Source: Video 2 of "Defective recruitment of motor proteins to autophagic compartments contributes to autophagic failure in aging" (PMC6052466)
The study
The authors compare autophagy and the trafficking of autophagosomes and lysosomes in cells and livers from young (4-month) and old (24-month) mice, and examine the motor proteins associated with these vesicles.

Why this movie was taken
It is part of a cell-free motility assay. Autophagosome fractions isolated from mouse liver (24-month-old if this is Video 2; 4-month-old if Video 1) were flowed into a 5 µl microscopy chamber precoated with immobilized, Taxol-stabilized fluorescent microtubules (red). After binding, the vesicles were stained with an antibody to LC3, an autophagosome marker (green). ATP is added in this assay so that motors already bound to the vesicles can act. There are no cells in the field. Single panel, 53 frames, 300 by 168 pixels; no clock or scale bar is printed, and the frame interval, scale and moment of ATP addition relative to the first frame are not stated.

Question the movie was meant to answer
Do LC3-labelled vesicles isolated from liver move along microtubules in vitro, and does this differ with the age of the mouse?

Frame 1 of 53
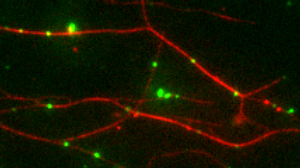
This is transport machinery taken out of the liver cell: autophagosomes, whatever motors stayed attached to them during isolation, and a fixed set of microtubule tracks. In cells, autophagosomes enclose cytoplasmic cargo and travel along microtubules to meet lysosomes, with dynein pulling toward minus ends and kinesins toward plus ends. LC3, anchored in the membrane by its lipid, marks these vesicles, and the antibody presumably reaches the LC3 on their outer face. Taxol keeps the tracks from depolymerizing, and no cytosol remains to supply fresh motors. Any ATP-driven movement would therefore report the motors each vesicle carries, which is what the study compares between ages.

At this point most LC3-positive vesicles are on or beside microtubules, singly and spaced along them, with a few apparently off any visible track. The larger, brighter LC3 bodies near the centre and on the upper filament are probably clustered vesicles, though large single ones are possible. Thick, bright tracks are probably bundles, and the apparent branches are probably microtubules that cross or separate from a bundle. Binding shows attachment but not motor activity, since other proteins could tether vesicles. One frame cannot reveal motion, and the tracks' polarity is unmarked, so direction alone will not distinguish kinesin from dynein.

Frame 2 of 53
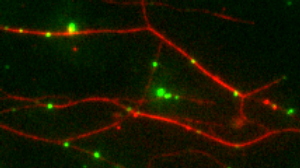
Almost all the LC3-positive vesicles hold their places on the microtubules over this interval, so most of them take no resolvable step. They may be rigidly tethered, carry inactive motors, or lack ATP if it has not yet been added; one interval cannot separate these. The vesicle near the central filament crossing shifts only slightly, which is within what thermal jiggling could produce.

The clearest change is in the tubulin signal. Beyond the right-hand junction, one of two compact tubulin bodies, probably aggregates or short microtubule fragments, has shifted back to overlap a faint LC3 vesicle that stayed nearly still, while its partner did not move. A loosely held fragment diffusing or swinging on a flexible filament would explain this, and so could a motor on the vesicle pulling it. The diffuse tubulin mass at the end of the short branch also changes shape, suggesting that parts of the tracks are not firmly anchored. Movement there should be judged against the track itself.

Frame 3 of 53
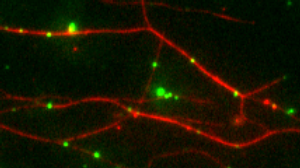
Beside the largest LC3 body, a neighbour that looked like one elongated particle now resolves into two touching vesicles. This supports clustering there, although the largest body itself remains unresolved. The outer member of the pair has shifted mainly sideways relative to the faint microtubule beneath, while the vesicles on either side barely move. A motor walking its cargo would be expected to carry it along the track, so a loosely tethered vesicle pivoting by thermal motion is more likely, though one small shift cannot exclude motor activity.

Other LC3 vesicles shift only slightly, including the one partway down the diagonal track, and none shows clear directed transport. The tubulin mass at the end of the short branch now contains a more compact bright spot, as if a loose microtubule end or aggregate has moved or come into focus. The tubulin body and faint LC3 vesicle beyond the right-hand junction still overlap, consistent with attachment but not proof of it.

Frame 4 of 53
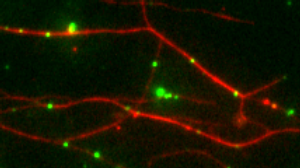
Two LC3-positive vesicles have made small displacements that follow their tracks, the first hint of movement along microtubules rather than sideways. The one just before the central crossing now sits farther from it along the same filament, and the one beside the large LC3 body on the upper microtubule has moved slightly away from that body. Motors carried by the vesicles could produce such steps. So could thermal diffusion along the track by a weakly bound vesicle, and only continued movement in one direction would favour motors. Most other vesicles hold their places, including those on the diagonal and lower tracks, so whole-field drift is an unlikely cause.

The touching pair beside the largest LC3 body stays together, with no run along its microtubule, in keeping with tethering. The short branch bends beside the diffuse tubulin mass, and a faint microtubule continues from the bend to the lower track. The branch therefore does not end at the mass, which is more likely an aggregate or coiled fragment held beside it. No LC3 vesicle is seen there to pull it, so thermal motion is probably enough to explain its shifts.

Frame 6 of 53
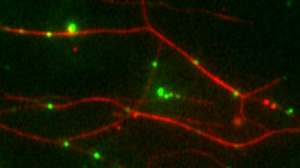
One LC3-positive vesicle now makes the best candidate run so far. The vesicle partway down the diagonal track advances over both successive intervals toward the right-hand junction, following the filament, while the vesicle beside that junction stays put. Repeated displacement in one direction fits a motor carried on its membrane, but the path is still short enough for diffusion along the track.

The earlier hints of transport weaken: the vesicle beside the large LC3 body on the upper microtubule drifts back toward it, and the one at the central crossing does not continue its excursion. The largest LC3 body now shows two lobes, supporting a cluster, and the members of the touching pair separate slightly without a clear run.

Beyond the right-hand junction, the mobile tubulin body keeps closing on its stationary partner and is now slipping past the faint LC3 vesicle, which does not follow it. On the lower track, a bright tubulin knot present until frame 5 is gone at frame 6, leaving the filament continuous beneath. It was probably a loosely attached aggregate or fragment that came off, since the track itself is unbroken. LC3 and tubulin both dim in that same single step, so focus or illumination, not LC3 loss, probably explains the fainter vesicles.

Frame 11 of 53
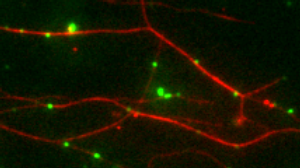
The steadiest movement in the field now belongs to tubulin, not to an LC3 vesicle. Beyond the right-hand junction, the mobile tubulin body keeps sliding along the faint microtubule it shares with its partner, never visibly backing up, until the two nearly touch. It leaves the faint LC3 vesicle behind, so that vesicle is not carrying it. Motors left on the surface or on the fragment could pull it, but a stretched tether or capture by the partner could also draw it in.

The vesicles do less. The diagonal-track vesicle holds almost the same position throughout, so its earlier advance now looks more like a brief diffusive shift, or a motor that paused, than sustained walking. The vesicle beside the large LC3 body on the upper microtubule first edges toward that body, then moves back past its starting point along the same track. This reversal fits a weakly bound vesicle diffusing along the lattice, although opposing motors could also produce it. The vesicle at the central crossing only jiggles.

Beside the largest LC3 body, the touching pair draws together until its members are barely resolved. Close packing or pivoting is likely; fusion cannot be inferred. The tubulin mass by the short branch keeps changing shape beside the bend. Binding still far outweighs vesicle movement.

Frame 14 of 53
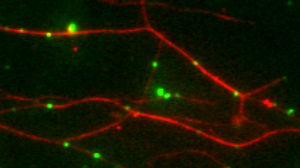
The LC3 vesicles stay in their bound, mostly non-transporting state, and none makes a sustained run. The diagonal-track vesicle shifts mainly across the filament, from its edge to its axis, without advancing toward the right-hand junction. That looks like a vesicle rocking on its attachment and further weakens its case as a motor-driven run. The vesicle beside the large LC3 body edges back toward it, and the one at the central crossing moves slightly away from the crossing and then holds, both within their earlier wandering.

Beyond the right-hand junction, the mobile tubulin body completes its approach: by about frame 13 it meets its stationary partner and stops, with the faint LC3 vesicle left just behind it. Stopping at contact fits either a driven fragment running into an obstacle or a diffusing one sticking to another aggregate.

The tubulin mass by the short branch separates from the filament, becomes diffuse, then returns partway, while the branch runs on past it to the lower track. An aggregate or coiled fragment tethered beside a bent microtubule remains the best reading. Its movement, with no bright LC3 vesicle attached, suggests thermal motion on a flexible tether.

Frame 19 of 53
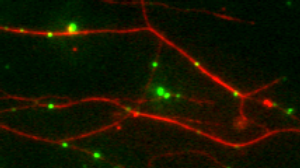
Most vesicles stay bound without sustained transport, but a few make small shifts along their tracks, and these differ in timing. The diagonal-track vesicle edges toward the right-hand junction, slips back, then advances again to end only slightly ahead. Such a reversal fits one-dimensional diffusion by a weakly bound vesicle, although a motor that lets go and rebinds could do the same. The vesicle beside the large LC3 body also wavers before ending nearer to it.

The vesicle at the lower fork behaves differently, creeping the opposite way, toward the fork, in small shifts without an obvious reversal. Whole-field drift cannot explain opposite movements, so this is now the vesicle to follow for slow motor activity, though its path is too short to exclude diffusion.

Beside the largest LC3 body, the touching pair closes up completely: from about frame 16 its two members appear as one rounded body. One may lie over the other or they may have packed tightly, and membrane fusion would look the same at this resolution.

The tubulin mass swings farther from the short branch early on, then stays rounded near the branch's bend with only small shifts. With no bright LC3 vesicle on it, a flexibly tethered aggregate remains the likeliest reading.

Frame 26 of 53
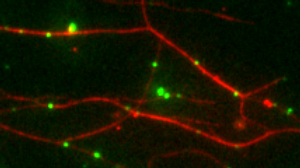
The vesicles are behaving more like loosely held cargo sliding back and forth than like cargo driven one way, and both candidates for transport now reverse. The diagonal-track vesicle advances toward the right-hand junction, pauses, then slips back along the filament past its starting point, while the vesicle at the junction stays put. Its round trip favours one-dimensional diffusion by a weakly attached vesicle, though opposing motors could also produce it.

The vesicle at the lower fork, which I had singled out for possible slow motor activity, retraces most of its path away from the fork, so its earlier creep now looks more like wandering. The vesicle beside the large LC3 body holds, then shifts slightly away late on, again within its usual range.

A small tubulin projection stands out on the thick part of the diagonal track near the end, possibly a loose microtubule end in a bundle. The tethered tubulin mass only wobbles. Most other vesicles remain anchored.

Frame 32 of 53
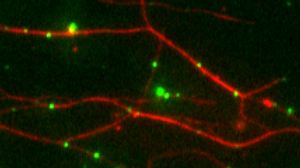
A different vesicle now makes the clearest along-track movement. On the upper microtubule, the faint LC3-positive vesicle farther out than the neighbour I had been following moves toward that neighbour in two small advances separated by pauses, then holds. The neighbour and the large LC3 body barely shift, so the track itself has not moved. Stepping by a motor on its membrane would fit, but so would diffusion followed by a stall, and the path is still short.

The diagonal-track vesicle first slips back slightly, then edges toward the right-hand junction again, adding another reversal to its wandering. The vesicle at the central crossing wavers but ends a little nearer the crossing. These three loosely held vesicles end displaced in roughly the same overall direction while anchored ones hold, so residual fluid flow is also possible.

The projection on the diagonal bundle persists, supporting a loose microtubule end, and the tethered tubulin mass only wobbles.

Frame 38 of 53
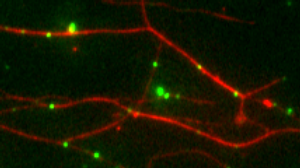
The clearest candidate from the last interval now reverses, so loose, bidirectional binding still explains the vesicles better than sustained transport. On the upper microtubule, the faint LC3-positive vesicle stays parked through almost the whole interval, then shifts in a single late step away from its neighbour, back the way it came. The large LC3 body holds still and the neighbour jiggles but ends where it began, so the track has not slid. A weakly held vesicle hopping along the lattice would do this, as would a motor detaching and rebinding. The diagonal-track vesicle settles from the filament's edge onto its axis and advances about as far, a small net gain toward the junction. These unlike movements make the steady residual flow I raised earlier less likely.

Beside the largest LC3 body, the outermost vesicle edges inward, then swings out and blurs at the end, probably rocking on its tether or leaving focus. The tubulin mass wobbles, then moves up against the short branch and looks more compact, again without a bright LC3 vesicle.

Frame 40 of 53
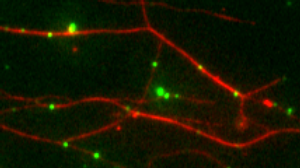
Loosely held vesicles keep sliding short distances along their tracks, now in opposite directions. The LC3-positive vesicle at the central crossing edges away from the crossing along its filament, mostly in the second of two steps, undoing its earlier approach. On the upper microtubule, the neighbour of the large LC3 body moves slightly toward that body while the body stays put. Opposed displacements weaken the residual-flow explanation further. Each vesicle stays within its earlier wandering, so weak binding with one-dimensional diffusion fits at least as well as motor stepping. The diagonal-track vesicle barely advances.

The outermost vesicle beside the largest LC3 body sharpens again and sits slightly inward, so its earlier blur was probably a brief excursion from focus on its tether, not detachment.

The tubulin mass swings away from the short branch in both steps and becomes diffuse around a small bright spot, exposing the branch's bend. With no bright LC3 vesicle on it, thermal motion on a flexible tether remains likeliest.

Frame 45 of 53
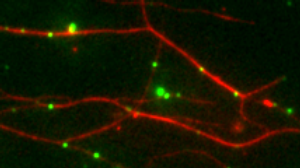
The vesicles still hop and return along their tracks, with no sustained run. On the upper microtubule, the faint outer LC3-positive vesicle shifts toward its neighbour early, holds, then slips back almost to its start while the large LC3 body stays put. Weak binding with one-dimensional diffusion fits this round trip, though a motor that detaches and rebinds remains possible.

The diagonal-track vesicle creeps, then makes most of its advance toward the right-hand junction in a final step, still a short move for a vesicle that has reversed before. The vesicle at the central crossing wavers and ends slightly nearer the crossing, while a brighter one farther back on that filament shifts slightly away.

Beside the largest LC3 body, the outermost vesicle rocks and ends slightly outward and fainter, as a tethered vesicle would. The tubulin mass stays diffuse, then ends compact and clear of the short branch, exposing the branch's continuous curve to the lower track. This supports an aggregate tethered beside a bent microtubule.

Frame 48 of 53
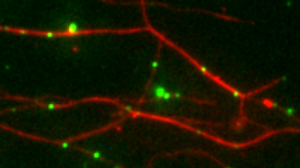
The vesicles remain mostly bound without sustained transport, but the diagonal-track vesicle keeps gaining ground toward the right-hand junction. It steps forward, slips back slightly, then steps forward again while the vesicle at the junction and the projection on the bundle hold nearly still. Added to its last advance, this modestly revives the case for a motor on its membrane. The intervening slip, part of the shift being across the filament, and its earlier reversals still fit weak binding with one-dimensional diffusion.

The vesicle at the central crossing edges away and mostly returns, and the neighbour of the large LC3 body shifts barely outward. Beside the largest LC3 body, the outermost vesicle rocks inward, then partly back, as a tethered vesicle would.

The tubulin mass makes the largest movement, quickly swinging back against the short branch, becoming diffuse and overlapping its bend. With no bright LC3 vesicle on it, thermal motion of a tethered aggregate remains likeliest.

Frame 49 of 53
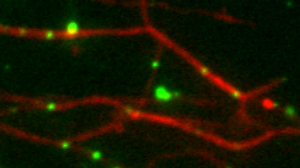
The vesicles stay bound to their microtubules, and most apparent changes here come from a loss of focus, since tracks broaden and dim across the whole field. The single vesicle body now touching the largest LC3 body therefore only seems to merge with it, which is not evidence of fusion, and the fainter outermost vesicle need not have lost LC3 or detached.

The diagonal-track vesicle shifts slightly farther toward the right-hand junction, while the vesicle at the junction barely moves. This extends its recent net advance, so a motor on its membrane remains possible, but the step is small, the blur makes its position less certain, and its earlier reversals still allow one-dimensional diffusion.

The tethered tubulin mass is no longer distinct, and the bent microtubule beside it is exposed. It fades more than the nearby tracks, so it has probably swung out of the focal plane on its tether, although detachment is possible. Taxol makes depolymerization an unlikely cause.

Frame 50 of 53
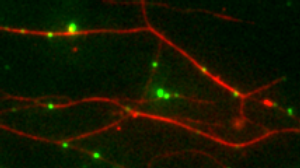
The vesicles remain attached through the brief loss of focus, and none makes a resolvable run. As the microtubules sharpen again, the vesicle touching the largest LC3 body is once more distinct, with the fainter outermost vesicle still beside the thin filament that runs past them. Their apparent merging was therefore optical, not fusion, and neither vesicle detached.

The diagonal-track vesicle ends very slightly farther from the right-hand junction, while the vesicle at the junction shifts still less. Part of the small advance I gave it in the last note was therefore probably blur, although it remains a little ahead of where it stood before focus was lost. The case for a motor on its membrane does not strengthen.

The tubulin mass reappears beside the bend of the short branch as a diffuse halo around a brighter spot. Its return argues against the detachment I left open and supports an aggregate swinging through the focal plane on a flexible tether.

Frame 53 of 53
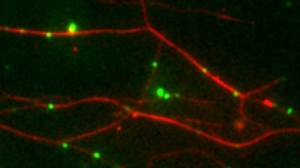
The vesicles finish the movie bound to their microtubules and without sustained transport. On the upper microtubule, the neighbour of the large LC3 body shifts slightly away from it early, then holds. The vesicle at the central crossing moves toward the crossing, pauses, and returns in the last step. The diagonal-track vesicle edges only marginally toward the right-hand junction, then partly slips back, yet ends the movie about a quarter of the way from its starting place to that junction. It is the only vesicle with a clear net gain; the others' short, unlike movements fit weak binding with one-dimensional diffusion, though weak or opposing motors remain possible.

The tubulin mass moves off the short branch and ends more compact, exposing the bend, as a tethered aggregate would.

The isolated autophagosomes in this field can thus hold microtubules, but show no convincing long, motor-driven run. That alone does not mean the motors are gone: phagosomes isolated with their motors also spend most of their time stationary or diffusing on microtubules (PMC11130734). Whether ATP was absent, motors were lost or inactive, or the vesicles were firmly tethered cannot be told here, and any age effect needs the matching movie and many more vesicles.

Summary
In liver cells, autophagosomes travel along microtubules to reach lysosomes, pulled by dynein and kinesins. Here isolated LC3-positive vesicles meet fixed, Taxol-stabilized tracks, so any ATP-driven movement must come from motors that stayed attached. With no clock or scale, times are frame numbers and distances are relative.

At frame 1 most vesicles are already bound, and most hold their places through frame 53. Several slide short distances and return, notably on the upper microtubule and at the central crossing, as expected for weak binding with one-dimensional diffusion.

The diagonal-track vesicle differs. It advances by frame 6, reaches farther at frame 21, slips almost all the way back to its frame-6 position by frame 25, then gains ground in small steps to the end. It finishes roughly a quarter of the way to the stationary vesicle at the right-hand junction.

The steadiest movement is not a vesicle's. Beyond that junction, a tubulin body closes on its partner from frame 1 to about frame 13 without visibly backing up, then stays. Beside the largest LC3 body, two touching vesicles draw together and look like one from about frame 16. A tubulin knot leaves the lower track between frames 5 and 6. The mass beside the short branch swings throughout, probably on a flexible tether. Defocus at frame 49 mimicked a further merging, but frame 50 resolved it.

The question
The movie answers partly whether the vesicles move along microtubules, and does not answer whether age matters. Binding is clear in every frame. One vesicle, on the diagonal track, shows net displacement along its filament, with the junction vesicle as a stationary reference. It moves slowly, with reversals mainly in frames 15–27, and its net gain is less than twice the spread expected of a random walk with its own step sizes, so a motor is possible but diffusion is not excluded. Reversals do not exclude motors either: vesicles carrying dynein and a kinesin run, pause and reverse in vitro (PMC10662051), and isolated phagosomes are mostly stationary or diffusive (PMC11130734).

In the paper's other movie of this assay, one large LC3 body slides along a fixed bundle over the first 17 or so frames, about twice its own width, with no clear reversal, then parks near another. Most vesicles there also stay put. Directed-looking movement therefore occurs in the assay, but one body in each field cannot measure an age effect, and which file belongs to which age is inferred. A no-ATP control, a known frame interval and marked polarity are also missing.

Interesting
1. The tubulin body moves past a nearly stationary faint LC3 vesicle and stops on meeting its partner. The large LC3 body in the other movie also moves only early and slows to a halt. Motors running out of ATP or meeting an obstacle could do this; so could settling, a relaxing tether or fading flow after the chamber was filled. The movements are clear, their cause is not. Test with no ATP, with no vesicles, and with a later ATP addition.

2. Neighbouring vesicles differ in mobility: the diagonal-track vesicle progresses while the one at the junction stays fixed. Junctions might trap vesicles through contacts with several filaments, or the vesicles may carry different motors. Confidence is low with so few vesicles. Compare many junction and mid-track vesicles, co-staining for dynein and kinesin.

3. Two touching vesicles become one rounded body without the neighbouring vesicles moving in. They may stack, pack tightly or fuse. Confidence in the closing-up is high and in any cause low. Test with two differently labelled vesicle populations and a membrane or content-mixing dye.

